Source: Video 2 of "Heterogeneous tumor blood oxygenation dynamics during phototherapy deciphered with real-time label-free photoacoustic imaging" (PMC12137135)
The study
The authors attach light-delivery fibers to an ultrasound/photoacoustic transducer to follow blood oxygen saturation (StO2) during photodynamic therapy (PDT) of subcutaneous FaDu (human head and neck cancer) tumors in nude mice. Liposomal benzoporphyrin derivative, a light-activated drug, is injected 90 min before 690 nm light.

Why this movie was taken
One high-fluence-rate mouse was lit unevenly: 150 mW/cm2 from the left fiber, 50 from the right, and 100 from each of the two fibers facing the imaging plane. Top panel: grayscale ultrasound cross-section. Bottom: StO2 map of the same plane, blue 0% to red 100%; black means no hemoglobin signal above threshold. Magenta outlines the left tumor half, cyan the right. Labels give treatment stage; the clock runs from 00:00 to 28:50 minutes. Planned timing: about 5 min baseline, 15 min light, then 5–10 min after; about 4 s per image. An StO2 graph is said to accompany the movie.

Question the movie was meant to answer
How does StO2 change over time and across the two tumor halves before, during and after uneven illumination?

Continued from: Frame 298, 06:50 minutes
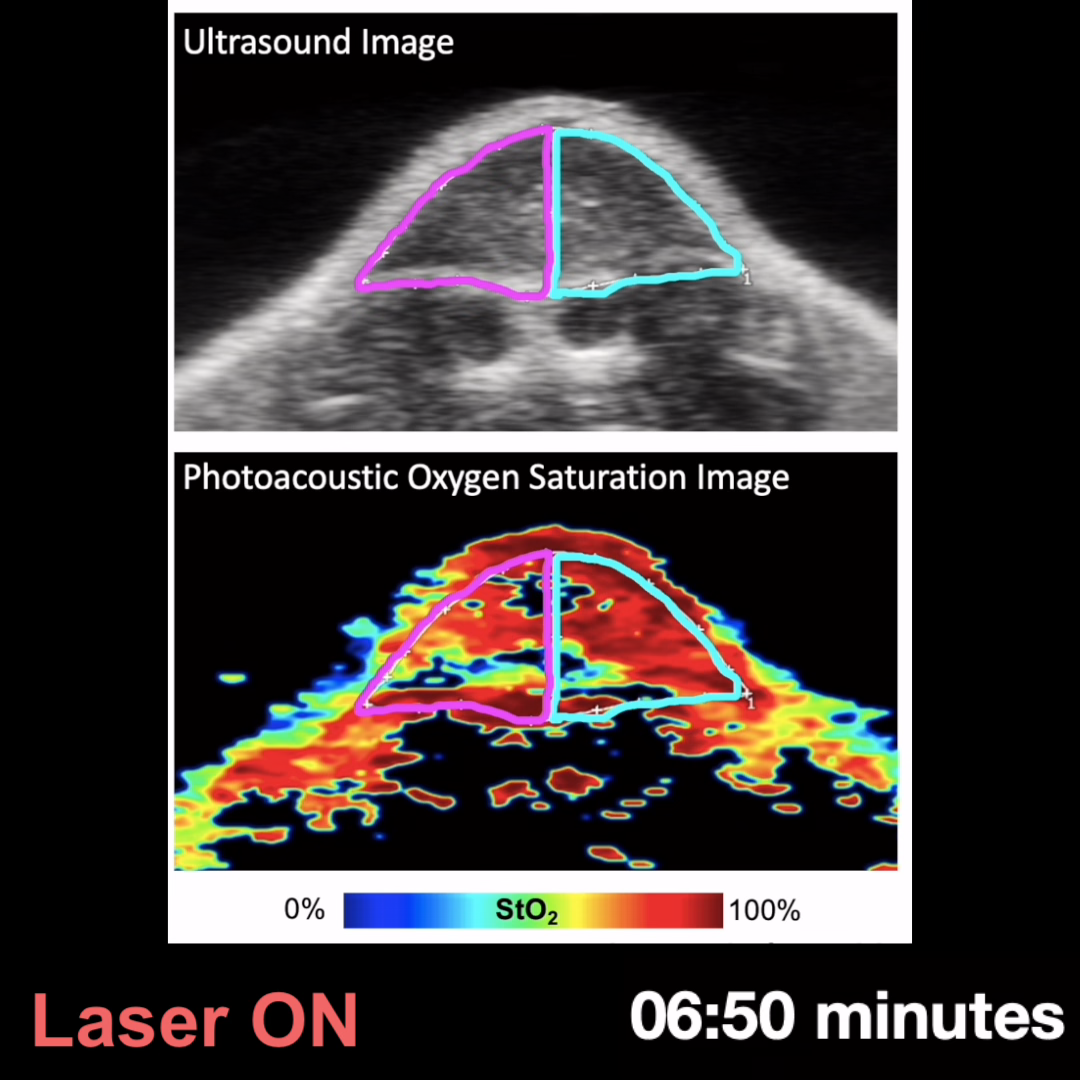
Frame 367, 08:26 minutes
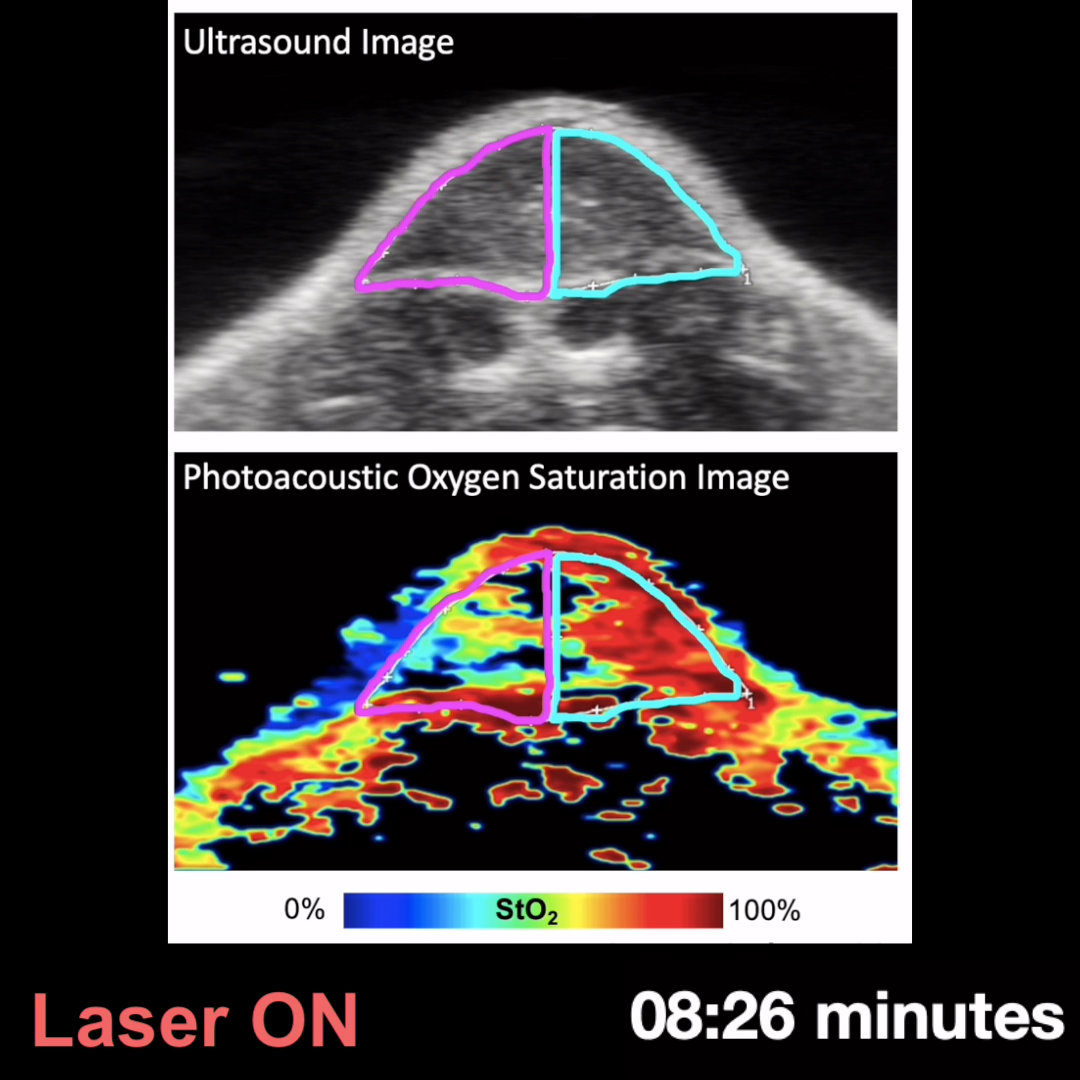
The tumor's left half is now losing blood oxygen from its outer surface inward, and the fall has deepened rather than levelled off. The left-side skin and outer tumor edge drop from intermediate to low, clearly by 07:40, while intermediate values spread toward the midline. This gradient follows the expected weakening of light away from the strongest fiber, so photodynamic oxygen use probably outpaces delivery most where fluence rate is highest.

Slowed or stalled flow could deepen the deficit, because trapped red cells keep giving up oxygen. The low values themselves come from hemoglobin still detectable there, so blood has not simply drained away, though this does not show that it is flowing. The upper midline pocket widens into the left half, perhaps from local blood loss or fading signal.

The left base stays near maximal. The right half remains mostly high but slips slightly from near maximal, with intermediate patches near the midline, a weaker, later response consistent with its lower light dose. Ultrasound anatomy barely moves.

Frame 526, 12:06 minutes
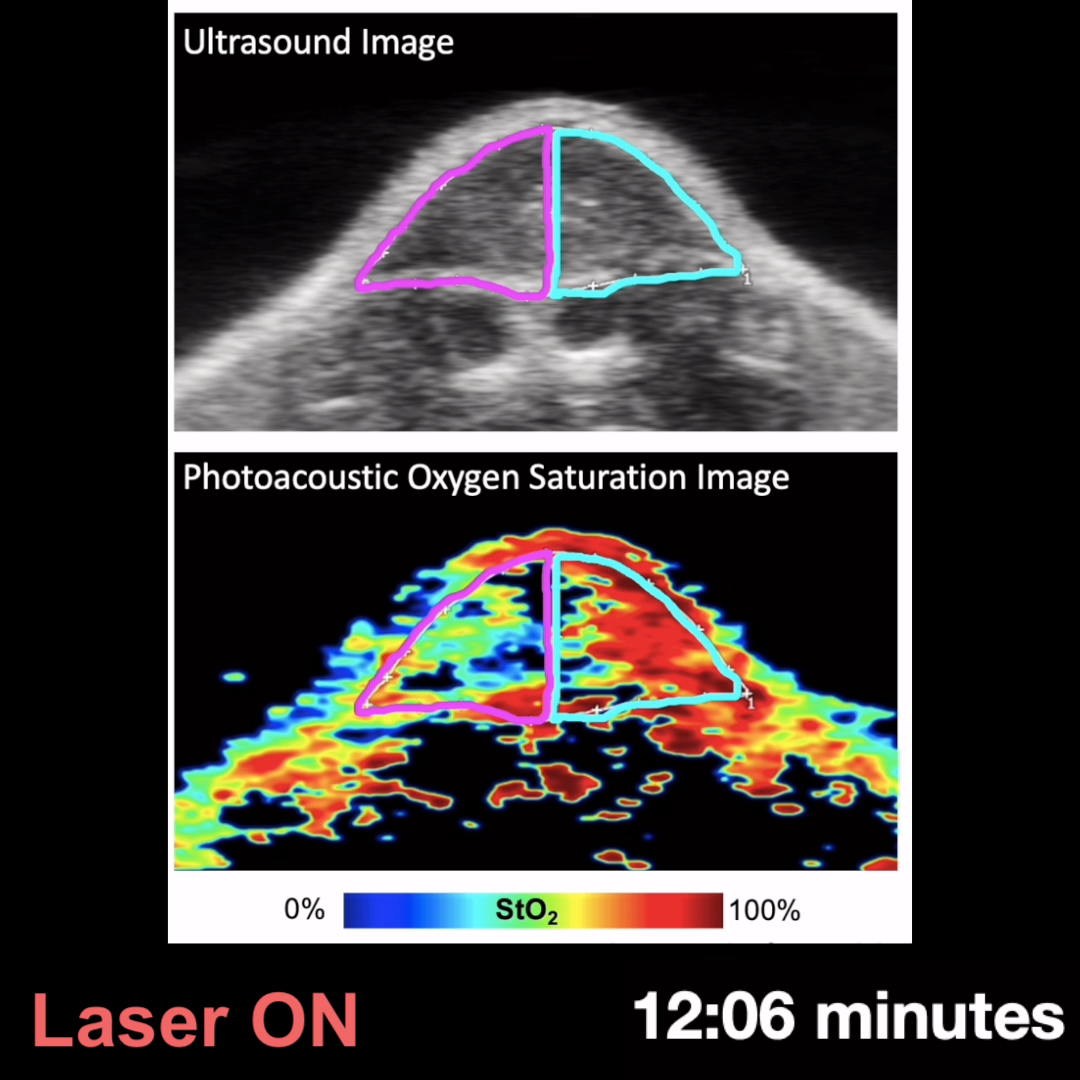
The tumor's left half first loses more oxygen, then partly regains it while the light is still on. Its average reaches a floor near 42% from about 09:40 to 10:40, with most of the interior below 30%. The outer part bottoms out first, near 09:40, and is rising by 10:18, while the part nearer the midline stays lowest until about 10:45; by 12:06 both read nearly 50%.

This inward delay fits photobleaching: the drug is probably destroyed fastest where light is strongest, so oxygen use falls there first. Vessel dilation, or damaged cells respiring less, could also help. Red cells trapped in stalled vessels could hardly reload, so lasting stasis in the recovering tissue, which I raised earlier, now looks less likely.

The low zone does not stop at the midline: the upper inner part of the right half falls from about 75% to 55% near 10:20, then begins recovering, while the rest of the right half stays high. The skin over the dome dips as well. The left base, previously spared, drops to about 76%, especially toward its outer end, so deeper tissue is affected later. Ultrasound anatomy is still, arguing against motion.

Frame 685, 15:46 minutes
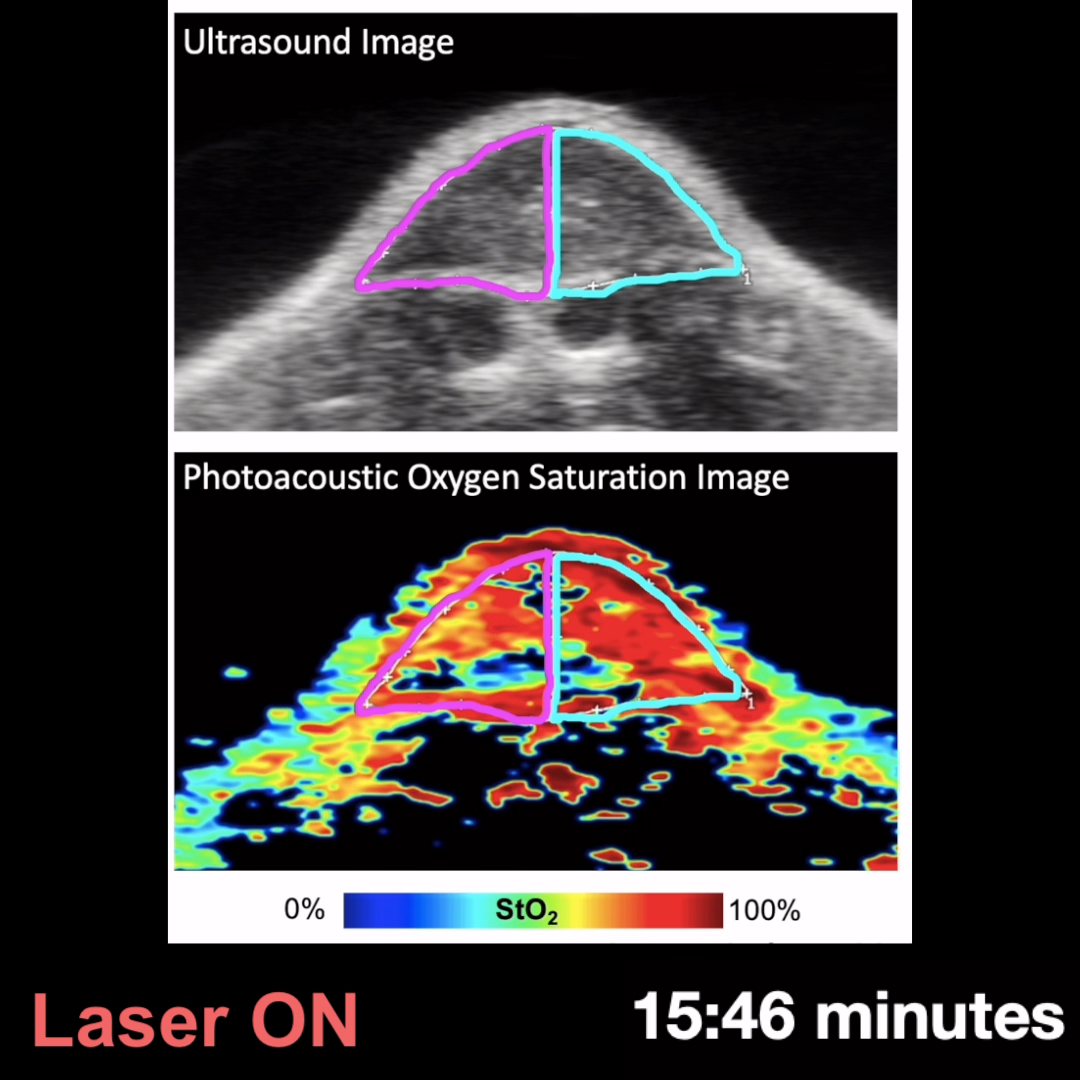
The tumor's left half regains much of its blood oxygen while the treatment light stays on, so delivery now outpaces consumption across most of it. The interior changes little until about 12:43, then climbs, fastest around 14:00–15:00, to an average near 70% by 15:46, still well below its pre-light level. The inner right half recovers sooner, from about 65% to above 80% by 13:10. With the light still on, less photodynamic oxygen use after photobleaching fits well; increased flow or reduced respiration by damaged cells could contribute. Hemoglobin becomes detectable again across much of the upper midline pocket, and the left base turns upward after about 13:40 to reach 83%, so neither earlier change reflected lasting vessel shutdown.

Recovery is uneven: the part near the midline now reads slightly higher than the outer edge and skin. That reverses the earlier inward gradient and weakens photobleaching as the whole explanation; vessels injured nearest the strongest fiber may be limiting resupply there. The lower midline band stays near 38% beside weak-signal pockets, so the deepest-lying deficit lasts longest. Both flanks drift lower, while the rest of the right half remains mostly high and ultrasound anatomy is still.

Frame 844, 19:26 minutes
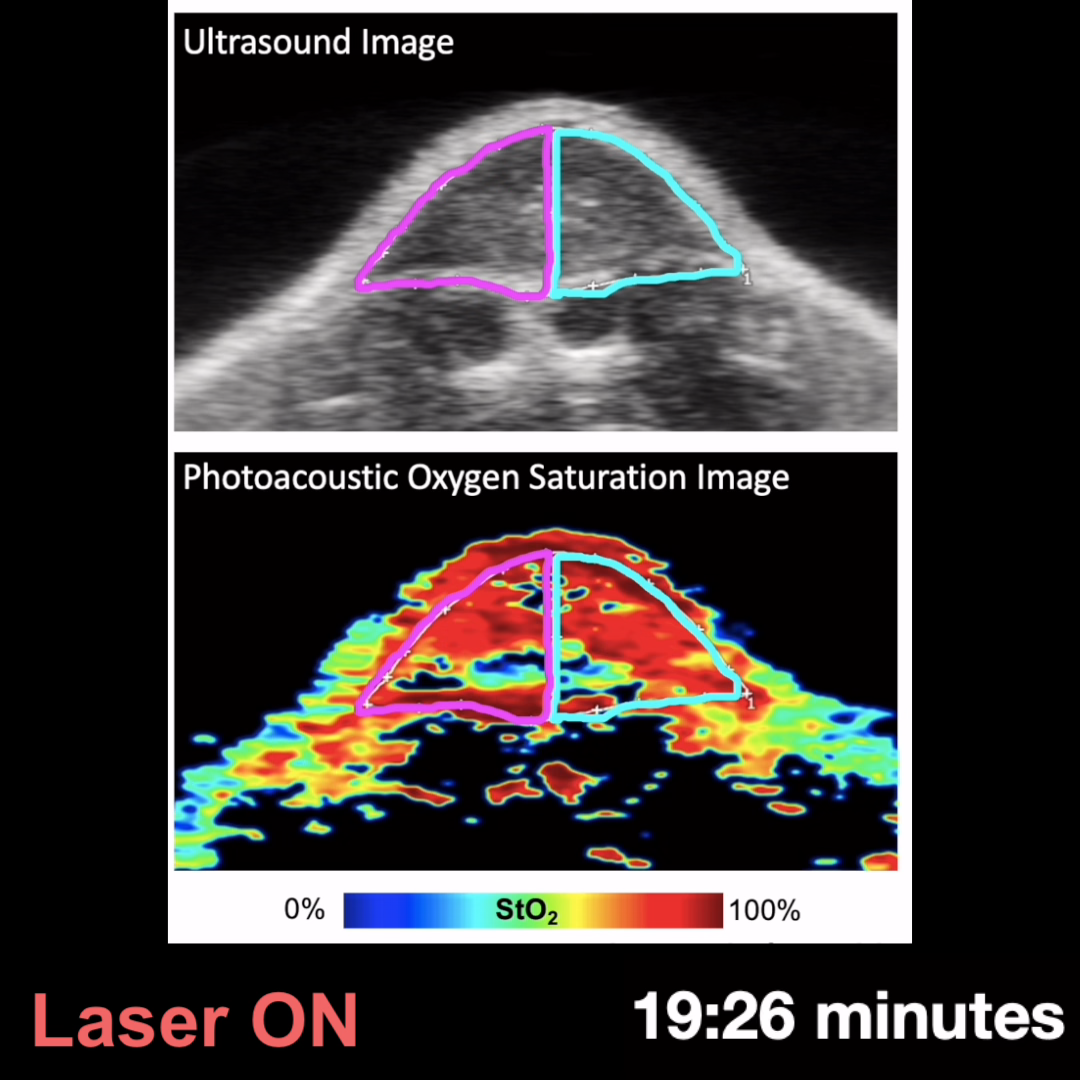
The tumor's left half continues to regain oxygen with the treatment light still on, more slowly than before. Its average rises from about 70% to 80%. The intermediate patches in its outer part and overlying skin shrink but do not vanish: the outer part reaches about 78% while the part nearer the midline reaches 87%, both short of the 95% or so before light. The outer edge nearest the strongest fiber therefore still lags, so limited resupply there, which I suggested last time, remains possible; continued drug photochemistry or altered light at the edge could also hold it back. Falling photodynamic oxygen use as the drug bleaches remains the simplest explanation of the overall rise, with raised flow or reduced respiration possible contributors. Recovered saturation does not show that the cancer cells survived.

A general rise in arterial oxygen fits poorly: the left flank gains oxygen while the right flank slips further, and the right half stays near 82%. The left base returns to about 93%. The lower midline band climbs only from about 38% to 46% on the left and not at all on the right, perhaps because supply is poor, the drug bleaches slowly under weaker light, or the signal is unreliable. The still ultrasound anatomy argues against motion.

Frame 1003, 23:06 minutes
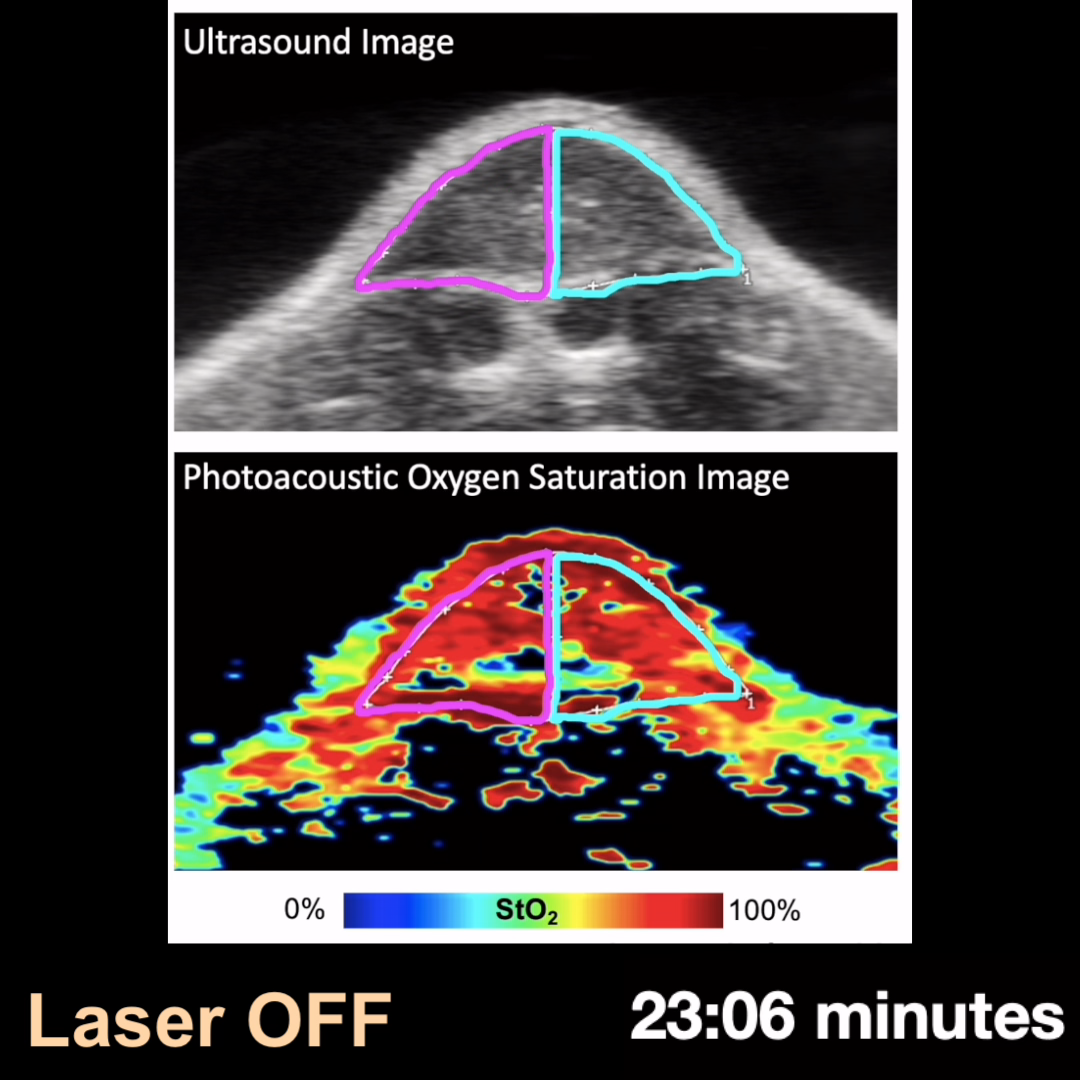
The tumor's blood makes a small further gain once the treatment light goes off, between 19:46 and 19:55. The outer left half rises from about 79% to 85% within some 80 seconds and then levels off, and the whole half reaches 86% by 23:06; there is no large rebound. Light-driven oxygen use in the left half was therefore probably already small, as expected if much of the drug had bleached, although strong flow could have masked what remained.

Both flanks and the left outer skin also gain several points in the same first 80 seconds. Ending light exposure on both sides could explain this, but so could a systemic change in flow or breathing. Saturation has not collapsed in three minutes of dark, so acute vessel shutdown is not evident, though delayed injury remains possible.

The lower midline band is still low but starts to recover: its left part climbs from about 47% to 60%, and its right part, flat near 54% for the last several minutes of light, rises to about 60%. That timing suggests residual photodynamic consumption may have helped hold the band down, perhaps because weaker light bleached less drug there; slow resupply or biased weak signal remain possible. Ultrasound anatomy is still.

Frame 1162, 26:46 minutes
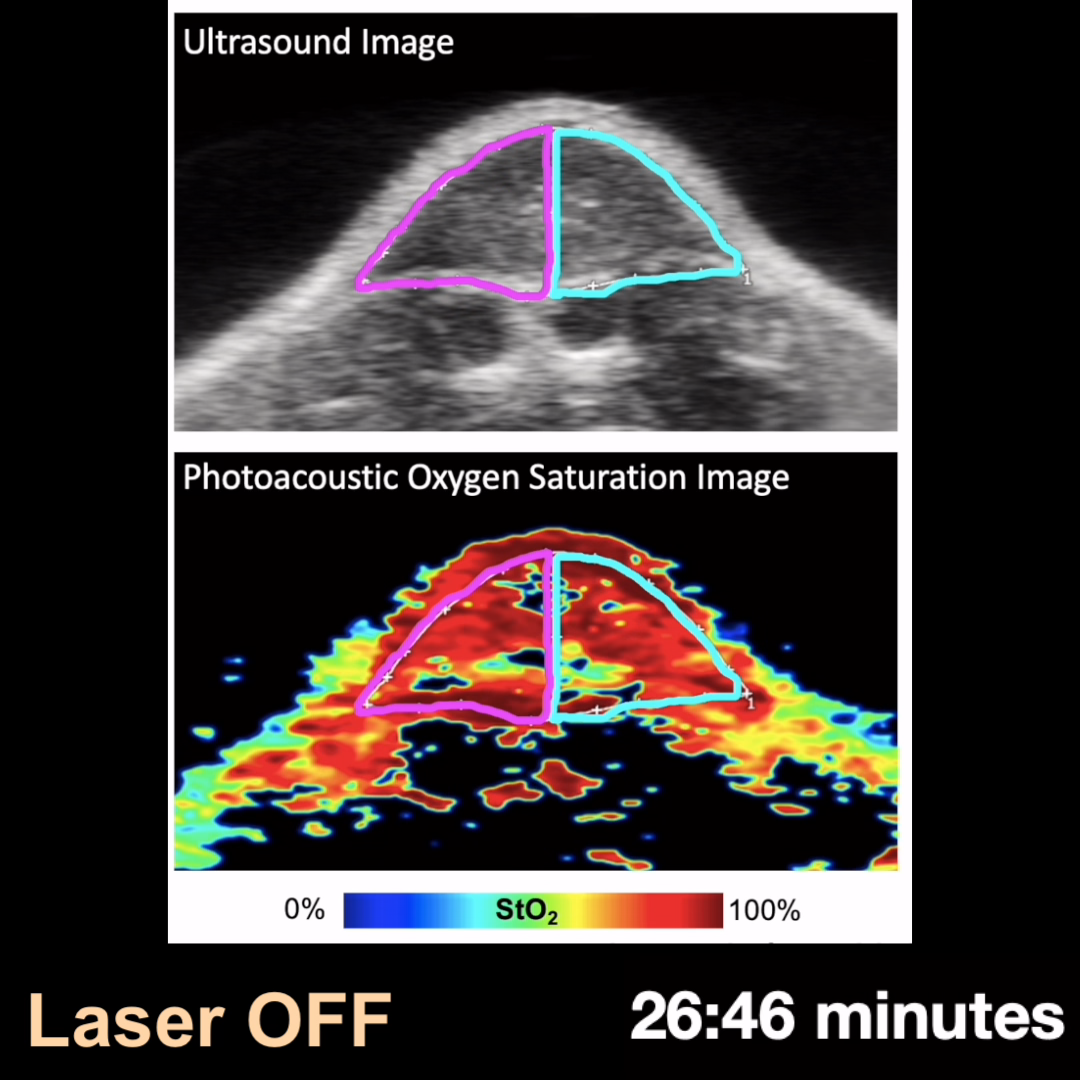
The tumor's blood holds its recovered saturation in both halves, about 87% left and 86% right, through nearly seven minutes without treatment light, so oxygen delivery still meets or exceeds what the surviving tissue removes. No vascular collapse follows treatment within this window, although in Photofrin-treated mouse tumors oxygen pressure fell again one to three hours after light (PMC2150183).

The main change is in the lower midline band, which continues the recovery that began after light-off: its left part climbs from about 60% to 70% and its right part to about 66%, more slowly toward the end. Its low core gives way to intermediate and some high values, while the left lower pocket shrinks as more hemoglobin becomes detectable. Better red-cell filling would raise both signal and StO2; stronger signal alone could also make the estimate less biased. Poor supply delaying repayment of an oxygen debt, or relief from residual photochemistry, would both fit this slow course.

Both flanks hold or edge upward by a few points and the right half gains slightly too, so a mild systemic improvement may contribute, but it is much smaller than the band's rise. The ultrasound anatomy remains still.

